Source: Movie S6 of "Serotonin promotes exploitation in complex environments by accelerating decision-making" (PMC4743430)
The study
The authors film C. elegans that have been kept off food as they reach bacterial food, and test what serotonin, the neurons that make it and its receptors do in the worms' locomotion and use of food patches.

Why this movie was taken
It is one of the calcium recordings from single serotonergic neuron types in freely crawling animals. A food-deprived adult expresses GCaMP3.0 (brighter when calcium rises) in ADF, a chemosensory serotonergic neuron of the head, on a lite-1 background, which reduces innate responses to blue light. The worm starts on bare agar inside a ring of bacteria and approaches the ring's inner edge. Single greyscale fluorescence view; the paper describes the target neuron as the only bright particle in the head and does not explain other bright areas. Probably 5 frames per s at 10x; the printed clock (min:s) runs from -00:40 to 01:39, with zero presumably the arrival at the lawn edge. No scale bar.

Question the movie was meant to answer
Does ADF fluorescence change as a worm approaches and meets a new bacterial lawn, and if so, when?

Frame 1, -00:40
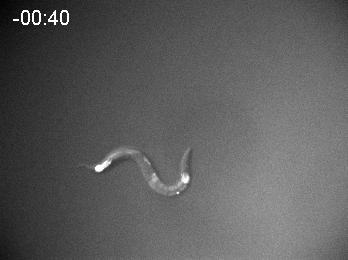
The ADF neurons are a pair of sensory cells beside the pharynx. Each sends a dendrite to the nose, where its cilium samples the surroundings, and an axon into the nerve ring. Other work shows that ADF makes serotonin and responds to food cues (PMC3564447; PMC13044313), so it could tell a hungry worm that food is near. GCaMP3.0 brightens as ADF calcium rises, a proxy for its activity; calcium entry can also promote serotonin release, but release is not measured here. The experiment asks whether that signal changes before the lawn, at its edge or only after entry.

At 40 s before presumed arrival, the food-deprived worm holds the alternating dorsal and ventral bends of crawling, though one frame cannot show its direction. The thin whip beyond the brightest end marks the tail, so the blunter, dimmer end is the head. The bright body behind it lies about a sixth of a body length from the nose, where the pharynx meets the gut: too far back and too large for ADF. In the same paper's NSM recording a similar lobed body sits at this place, and the neuron is a small spot ahead of it, so this is probably anterior gut. ADF should be a small point farther forward, and none stands out yet. The saturated tail signal is probably gut too. No lawn edge is near the nose, so this is the pre-contact reference.

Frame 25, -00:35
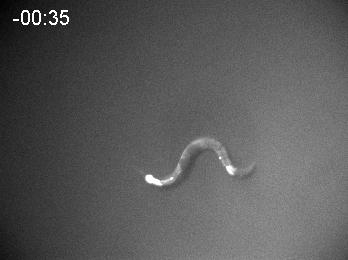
The food-deprived worm is crawling forward, with the dim tapered end leading and the whip-like tail following, which confirms the earlier head assignment. It covers roughly half a body length in 5 s without a pause or reversal. The bend that was in its front half now lies near the tail, yet has hardly moved over the agar, so the body slides through its own bends with little slip. In other work, motor neurons drive such waves by contracting dorsal and ventral muscle in alternation, while head swings set each new bend and sweep the chemosensory cilia across the surface.

No distinct point appears in the head ahead of the bright body, so ADF is dim, which fits low calcium away from food. The bright body itself, probably anterior gut, changes outline as the neck bends and looks somewhat whiter at the end. It is near saturation and the worm has crawled into brighter illumination, so this is no clear calcium rise. No lawn edge is visible yet, and this remains the approach baseline: active travel without a demonstrable ADF response.

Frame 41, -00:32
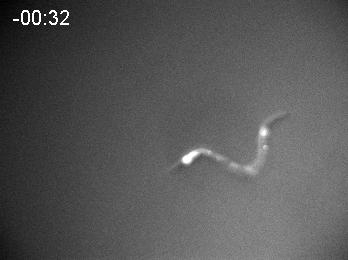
The worm keeps crawling forward and steepens its course. Its head swings hard to one side, the neck follows into a deep bend, and the nose then begins to curve the opposite way, starting the next half-wave. The body is drawn through that bend, which now lies near midbody, while the older one has reached the tail base. In other work, head and neck muscles set each bend and motor circuits, helped by proprioception, pass it backward. It covers about a quarter to a third of a body length in 3 s, so there is no clear slowing. The sharp swing could be steering or just a large undulation; one swing does not show that the worm senses food.

The presumed anterior gut looks rounder and dimmer at the end, but the whole worm has softened at the same moment, so focus explains this better than falling calcium. A smaller spot just behind it keeps its place in the body, as a fixed cell or gut granule would, and blurs too. No point shows in the head where ADF should lie, but a blurred frame could hide one; the sharper frames before it show none either.

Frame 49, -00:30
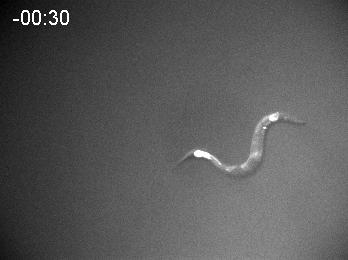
The worm continues forward, and its head completes the opposite half-wave: the nose swings over, a new bend forms at the neck, and the older midbody bend now lies farther toward the tail. Nose and tail each advance only about a tenth of a body length, with smaller steps late in the interval. That suggests mild slowing, although speed also fluctuates during ordinary undulation.

With the worm sharp again, the bright body regains its intensity, supporting defocus as the cause of the earlier dimming. It is patchy and spans nearly the body's width, much too large for one ADF soma even allowing for glow, and lies at about the pharynx-gut junction, as the first ring of intestinal cells does. In other worms, transgenes often leak into the first and last gut cells, which would also explain the tail signal. ADF should lie farther forward, where the head shows only a faint speck. Its GCaMP is therefore dim before contact, consistent with low calcium.

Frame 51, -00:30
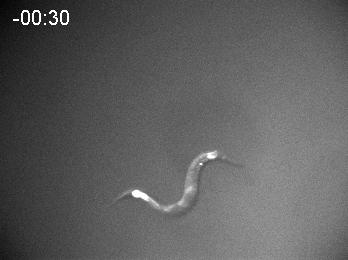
The worm barely crawls in this interval, which lasts under a second by the clock. Head, gut and tail all shift across the view by nearly the same amount while the body keeps almost the same bends. A crawling worm would have slid along its own curve and passed its bends toward the tail, so the stage was almost certainly moved to keep the animal in view. The nose dips slightly further from the neck axis, consistent with the head muscles continuing the current swing. If the stage also moved earlier, distances across the view would mislead, so the mild slowing I suggested is less secure than the bend pattern.

The bright body at the presumed pharynx-gut junction stays saturated and patchy, and its small change in outline is no calcium event. A faint spot just ahead of it could be ADF or pharyngeal tissue, but it is too weak to identify. No lawn edge is visible, and no ADF response is demonstrated.

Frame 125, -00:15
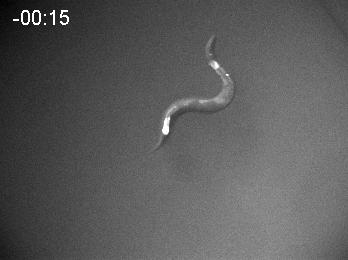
The food-deprived worm stays in forward crawling and steers toward a new heading. The nose swings from side to side, each new neck bend passes back to the tail, and the S-posture from the start recurs and then returns rotated, so the wave has completed about two cycles without a visible reversal. The course swings strongly to one side, probably because successive head swings were unequal. That could be chemotaxis toward bacterial cues, in which other work shows sensory neurons bias head bends, but spontaneous curving would look the same. Stage shifts make its speed unreliable.

A small point begins to show ahead of the anterior gut, beside the rear pharynx, a plausible place for an ADF soma. It is nearly lost in the head until about -00:18, then stands out at roughly twice its earlier contrast from -00:17, though it flickers. A bright speck behind the gut stays constant throughout, so general focus does not explain the change. This may be the start of a rise in ADF calcium, still over half a body length from the food, perhaps to odour; it must grow or persist to count. A faint arc far beyond the nose may be the lawn margin or an optical border.

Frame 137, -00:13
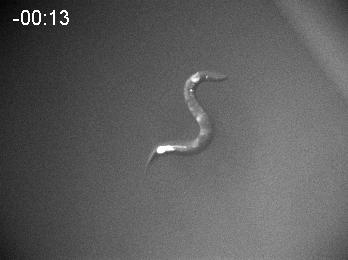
The food-deprived worm continues forward and turns its head toward what is probably the bacterial ring. Its nose swings through most of a right angle over about 2 s, the neck folds into a new bend, and the older bend slides tailward, so one-sided head and neck contraction is probably setting the new course. Stage movement brings the broad pale margin into view about half a body length from the nose; its shared motion with the agar makes the earlier arc more likely lawn edge than optical border. Attractants from the bacteria could have biased this swing, but ordinary undulation would also carry the nose this way.

The ADF candidate spot brightens through the turn. Its contrast rises to more than twice that of the first 20 s, while the speck behind the gut stays unchanged, so falling out of focus or back into it is not the cause. Head rotation could still contribute during so large a swing. The head has not touched bacteria, so if this is ADF calcium, airborne or diffusing bacterial chemicals are the likeliest stimulus. In other work, ADF of fasted worms responds directly to a food odour (PMC13044313).

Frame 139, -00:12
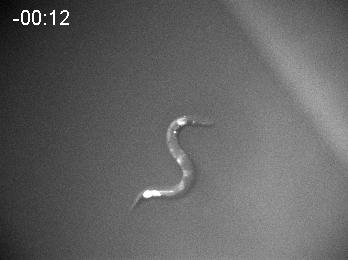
The worm makes little headway in this interval, which lasts a second or less, and its head only deepens the swing already under way. The nose dips a few degrees further to the inside of the neck bend while the rest of the S-posture hardly changes. The pale margin shifts with the whole body, so the stage was moved, and the nose remains about half a body length from it. The swing carries the nose slightly away from the most direct path to the margin, which fits ordinary undulation better than precise aiming. The margin is now seen as a band with dimmer ground beyond; in other work lawns are thickest at their edge, so this is probably the ring's rim.

The ADF candidate spot dips slightly as the head turns, which is within its flicker and probably rotation. It still stands at more than twice its contrast early in the approach, so the modest pre-contact rise is not lost.

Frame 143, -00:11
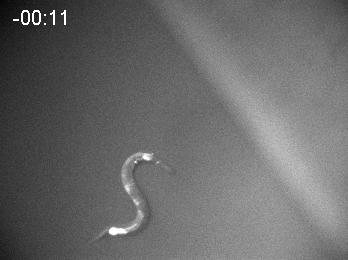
The worm continues forward crawling while its head bends further away from the bacterial margin. The presumed anterior gut slides from the crest of the neck bend to just beyond it, and the rear bend comes closer to the tail: the body is moving through its own wave. Meanwhile the nose rotates by roughly another 20 to 25 degrees toward the same inner side, probably through continued contraction of head and neck muscles on that side. It now points closer to parallel with the margin and stays about half a body length away, so this crawling brings the nose no nearer the food. This could be the end of a large swing before the head reverses or a lasting turn. Either way, it weakens the earlier suggestion that bacterial cues were drawing the head in.

The ADF candidate spot stays at the raised level it reached during the turn, with only small flicker, although the head has kept rotating. That makes a passing head angle less likely as the cause, and a modest rise in ADF calcium before contact more likely.

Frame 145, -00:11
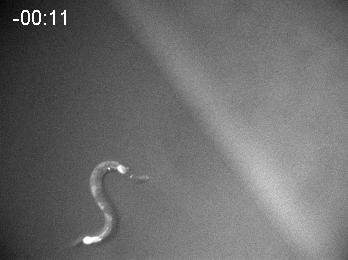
The worm ends its large head swing and begins the opposite one. The nose, which had pointed down into the neck bend, now turns back by roughly 20 to 25 degrees, putting a small counter-bend between the ADF candidate spot and the nose. Head muscles on the inner side are probably relaxing as those opposite contract. This favours the end of an ordinary large swing over a lasting turn away from food, and the nose again points more nearly at the bacterial margin. Bacterial cues could help time such a reversal, but the normal undulation cycle suffices. Headway is small: head, tail and lawn margin all shift together, as when the stage moves, and the nose stays nearly half a body length away.

The ADF candidate spot shows no further step but holds its raised level. The front of the head looks clearer, including a faint streak near the nose, which a change in head angle would explain. The pre-contact rise therefore persists at a plateau through this turning point.

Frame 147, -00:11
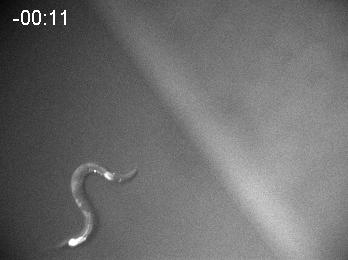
The worm completes the reversal of its head swing and now points its nose almost straight at the bacterial margin. In a second or less the head turns roughly another 40 degrees, and the small counter-bend becomes a smooth curve running from the ADF candidate spot to the nose. Head muscles on the margin-facing side are probably now contracted and those opposite relaxed. This supports the earlier reading that the turn away was only half of an ordinary undulation, though bacterial cues could still be strengthening this half. Much of the body's displacement is stage movement, since the margin moves too, but the nose gains slightly on it and the gap is now about two-fifths of a body length.

The ADF candidate spot looks dimmer and more drawn out on the outside of the bend, and the streak near the nose fades as well, while the speck behind the gut does not change. A dip this brief during so fast a head turn is better explained by rotation than by falling calcium. It remains above the level of the early approach, so the modest rise still stands, though posture clearly adds noise to it.

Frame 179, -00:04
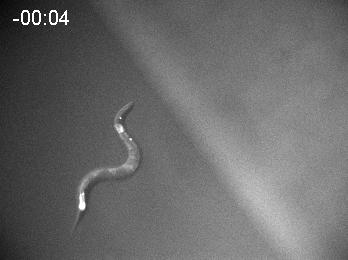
The worm crawls closer to the food through one more half-wave, and this headway is real because the bacterial margin stays almost fixed. Its head keeps bending past the margin-facing direction until the nose points slightly away at about -00:06, then swings back toward the food. The gut and trunk meanwhile slide through the bend made behind the head, without a pause or reversal. The course is oblique, yet the nose halves its gap to under a fifth of a body length. Bacterial cues may bias the swings, but ordinary undulation again suffices. One full head swing now takes about 10 s, against about 8 s early in the movie; stage shifts cannot cause that, so the worm is probably slowing mildly before it touches food.

The ADF candidate spot, a little over halfway from nose to gut, holds its raised level until -00:05, then nearly doubles in contrast within a second to a sharp point. The speck behind the gut stays constant and the gut does not brighten, so general focus is excluded. With the plateau before it, this second step makes a real rise in ADF calcium before contact the best reading, with head rotation adding noise. The steeper step comes as the nose nears the food, as a chemical cue growing stronger would predict.

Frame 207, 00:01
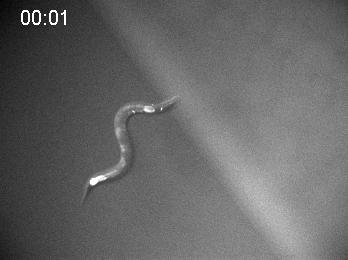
The food-deprived worm reaches the bacteria: its nose meets the inner edge of the pale band at clock 00:00 and lies just inside it a second later, supporting zero as lawn contact. The head first swings on until it runs almost along the margin at about -00:01. It then reverses, probably as head muscles on the opposite side contract, and this return half-wave carries the nose into the food. Meanwhile the anterior gut slides through the neck bend. Its travel along the body axis, steady over the last seconds, falls by about half within a second or so of contact, so slowing on food starts almost at once.

The ADF candidate spot peaks just before contact, at about -00:01, and stays near that level as the nose enters. It is now four to five times its early contrast and holds through swings to both sides, while the speck behind the gut is unchanged. ADF calcium has therefore most likely risen before contact, with no further step locked to contact. That order fits a chemosensory neuron warned by bacterial chemicals. Near-saturated pixels could hide a small further rise. In the paper's NSM recording, by contrast, the neuron brightens only about 2 s after zero.

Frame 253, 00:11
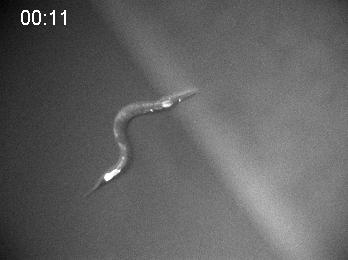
The food-deprived worm has now clearly slowed: its head creeps into the bacteria by only about a tenth of a body length in 10 s, against half a body length in 5 s earlier. Large head swings stop, and the S-posture slides slowly forward without a reversal. Most of the trunk is still on bare agar, so cues at the head or ingested bacteria are probably sufficient. In other work, serotonin from NSM, which responds to ingested bacteria, links feeding to slow locomotion (PMC9882198); the source of slowing cannot be read here.

The ADF candidate spot stays bright, slipping only slightly from its peak by 00:10 while the worm settles on the food. ADF calcium thus outlasts contact and overlaps the slowing, but it rose beforehand and does not step up with it, so this shows no cause. The presumed anterior gut brightens from about 00:02, stays saturated until about 00:07, then turns patchy again, while the specks ahead of and behind it do not follow. Focus is therefore unlikely; gut calcium, which rises in waves in the defecation cycle, or rotation could do this.

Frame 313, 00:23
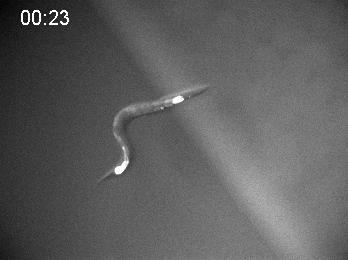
The worm stays in its slowed, food-contact state: over 12 s it creeps only about another tenth of a body length into the bacteria, without a visible reversal. The head and front trunk straighten and no large head swings return, while the rear body slides through the existing S-bend. Most of the trunk is still off food, so the slowing is probably sustained by cues at the head or by ingestion. In other work serotonin supports such slowing, but these frames cannot show which neuron supplies it.

The ADF candidate spot now fades, with flicker, from near its peak to its early level by about 00:22. The speck behind the gut also dims, but only by about a quarter, so focus or rotation explains a small part; falling ADF calcium is the better reading. ADF therefore appears to adapt or to lose its drive while the worm remains on food and slow. The presumed anterior gut stays patchy until about 00:21 and is solidly saturated by 00:23. The tail signal swells at the same time, as calcium in both ends of the gut would predict. Recurrence after about 20 s is fast for defecation, whose cycle takes 50 to 60 s in other work (PMC4657007).

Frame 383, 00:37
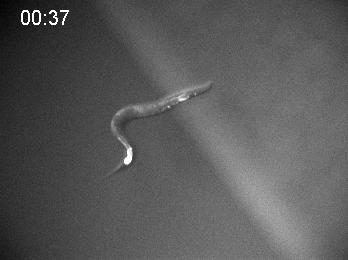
The worm stays in its slowed, food-contact state. Over 14 s its nose gains only a few hundredths of a body length, while the rear body creeps a little farther along the existing S-bend. Near 00:37 the nose tip hooks slightly to one side, a small head movement rather than a return to large crawling swings. Most of the trunk is still on bare agar, so food cues at the head, perhaps with ingestion, probably keep sustaining the slowing.

The ADF candidate spot stays at its early, dim level until about 00:36. It then shows faintly as the nose hooks and other specks sharpen, so rotation or focus explains this better than new activity. Its earlier rise has thus ended although the worm remains on food and slow, so sustained high ADF calcium is not needed to maintain the slowing. The presumed anterior gut stays saturated until about 00:27, shrinks by 00:30 and is patchy from 00:32. This second pulse lasted under 10 s, like the first; nearby specks do not follow it, which favours gut calcium over general focus.

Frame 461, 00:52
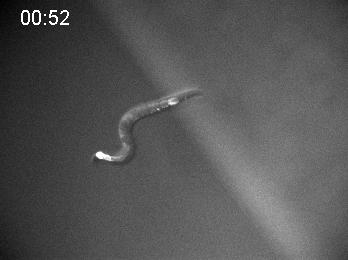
The worm switches from its slow creep into the food to a slow reversal, the first clear one in these frames. From about 00:40 the body slides backward, the tail curls and a new bend forms around the tail signal. By 00:51 that signal has slid tail-first through the bend, which now lies farther forward, while the anterior gut and trunk have drawn back by less than a tenth of a body length against a fixed margin. Backing stops at about 00:51. In other work, backward motor circuits drive such tail-to-head waves. The retreat is too small to take the nose out of the lawn, so it need not mean leaving food.

The presumed anterior gut fills from about 00:38, just before backing begins, is saturated from 00:42 to 00:47 and is patchy again by 00:52. A crisp speck just behind it does not change, so defocus is unlikely, and rising gut calcium is the better reading. In other work, intestinal calcium waves promote brief backward movement in the defecation cycle (PMC4657007), so the two may be linked here, though one coincidence cannot show it. The ADF candidate spot fades back to its dim level and shows no new rise.

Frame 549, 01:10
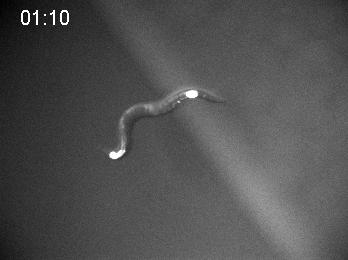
The worm ends its slow reversal and resumes creeping into the food: by 01:04 the anterior gut has advanced about a sixth of a body length, the rear trunk has straightened and the tail trails behind. A second, brief retreat follows by 01:07, when gut and nose draw back and the tail curls again. Forward motion has resumed by 01:10. The head has bent deeply and then partly straightened, staying inside the bacteria. Forward and backward motor circuits are probably alternating while food cues hold overall travel low.

The anterior gut is patchy through 01:01, begins to fill at about 01:03 and is solidly saturated at 01:07 and 01:10. Like the third pulse, this fourth one starts at or just before a reversal, and the tail signal swells with it, so linked gut calcium is more likely than a chance posture. A speck behind stays crisp, against a general focus effect. The ADF candidate spot returns faintly from about 00:55 to 01:02, at under half of its peak, while the head is bent, then fades. Because the head angle changed too, this may be a small ADF response or only better exposure of the soma.

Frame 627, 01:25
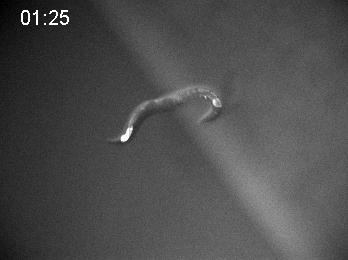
The worm stays at the food and changes course inside it by creeping forward, reversing and setting off again. It advances about a fifth of a body length by 01:18 while its head swings to the opposite side. It then backs up, tail curling, until about 01:22. By 01:25 it is moving forward again, with its head folded deeply back toward the margin. In other work, reversals coupled to turns at lawn borders help keep worms on food; that may be happening here, although much of the trunk is still outside.

The anterior gut stays solidly saturated through 01:12, shrinks by 01:15 and is patchy or dim thereafter. This new reversal comes without a gut pulse, so a pulse is not needed for backing, even if it accompanied the previous two. At 01:23 the gut is dim in nearly the same place and neck posture as at 01:12, and nearby specks are crisp at both times. Falling gut calcium is therefore more plausible than posture or general focus, though rotation remains possible. The ADF candidate spot stays dim.

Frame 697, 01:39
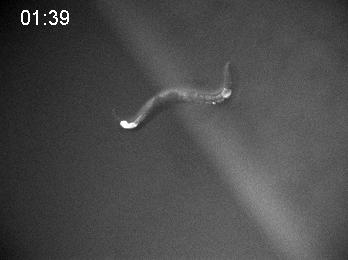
The worm stays on food by turning back from the lawn edge: it creeps around its folded neck until its nose reaches the inner margin at about 01:28 to 01:30, then reverses with its tail curling until about 01:36. Its head swings to the other side, and by 01:39 it is moving forward with the nose directed into the lawn. This supports the earlier edge-retention idea. Loss of bacterial cues at the nose probably helped trigger the reversal, though spontaneous reversals on food remain possible.

The anterior gut fills from about 01:27, is solidly saturated from 01:32 to 01:35, shrinks by 01:37 and is dim and patchy at 01:39. The rise starts before backing is visible, so reversal cannot be its sole cause. A similar neck bend at 01:25 and 01:32, with crisp specks nearby, makes a calcium rise plausible. These pulses have recurred every 20 to 25 s since contact, as a rhythm in gut cells would, though faster than the defecation cycle in other work. The ADF candidate spot shows no rise, even as the nose touches the edge again, so its response belongs to the first encounter in this movie.

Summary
A hungry worm crawls by passing dorsal and ventral muscle bends from head to tail, while head swings steer it and carry its chemosensory cilia across the agar. From -00:40 to 00:00 this worm crawled forward with no visible reversal, and its head-swing cycle lengthened from about 8 to 10 s. From about -00:17 a small spot ahead of the gut, probably ADF, brightened in two steps, peaked just before the nose met the bacteria at 00:00, and faded to its early level by about 00:22. Forward travel halved within a second or so of contact and was a creep by 00:08, with most of the trunk still on bare agar. In other work, serotonin supports such slowing, but its release is not visible here. From about 00:40 slow reversals alternated with creeping. At 01:28 to 01:30 the nose returned to the inner margin; the worm then backed up and was re-entering the lawn by 01:39. The large bright body behind the pharynx, probably anterior gut, pulsed repeatedly after contact.

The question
In this animal the answer is probably yes, and before contact. The ADF candidate's contrast was low until about -00:18, held at more than twice that level from about -00:13 to -00:05, and reached four to five times it by -00:01. It stayed high for about 10 s on food, then declined. There was no step locked to contact. A bright speck behind the gut stayed constant through the rise and dimmed only by about a quarter during the fall, so focus does not explain it. In the paper's NSM recording the neuron brightens about 2 s after zero, and a bright body like this movie's lies at the same place behind it, which is why I take the large body as gut and not ADF. Limits are the lack of a marker for ADF, head rotation, near-saturated pixels at the peak, and a single animal.

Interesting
1. ADF appears to rise while the nose is still over half a body length from the lawn and to climb more steeply close to it. This suggests that it senses chemicals spreading from bacteria; in other work ADF of fasted worms responds to a food odour (PMC13044313). I am fairly confident of the timing, less so of the cause. Odour without contact, worms with defective ADF cilia, and a calcium-insensitive reference fluorophore would test it.

2. The slowing outlasts the ADF signal: the worm is still creeping from 00:23 to 00:37, when the spot is back to baseline. ADF may announce food while another signal, such as ingestion sensed by NSM (another serotonergic head neuron), holds the worm there. The order is clear; the division of labour is a guess. Silencing ADF or NSM separately, and offering inedible bacteria, would test it.

3. The anterior gut brightens every 20 to 25 s after contact, the tail signal tends to rise with it, and the last three pulses begin at or just before reversals, though one reversal has none. This could be rhythmic gut calcium, which in other work promotes backing (PMC4657007), but its 50 to 60 s cycle is slower. Rotation is not excluded. Unsaturated imaging of gut calcium together with body contractions would settle it.

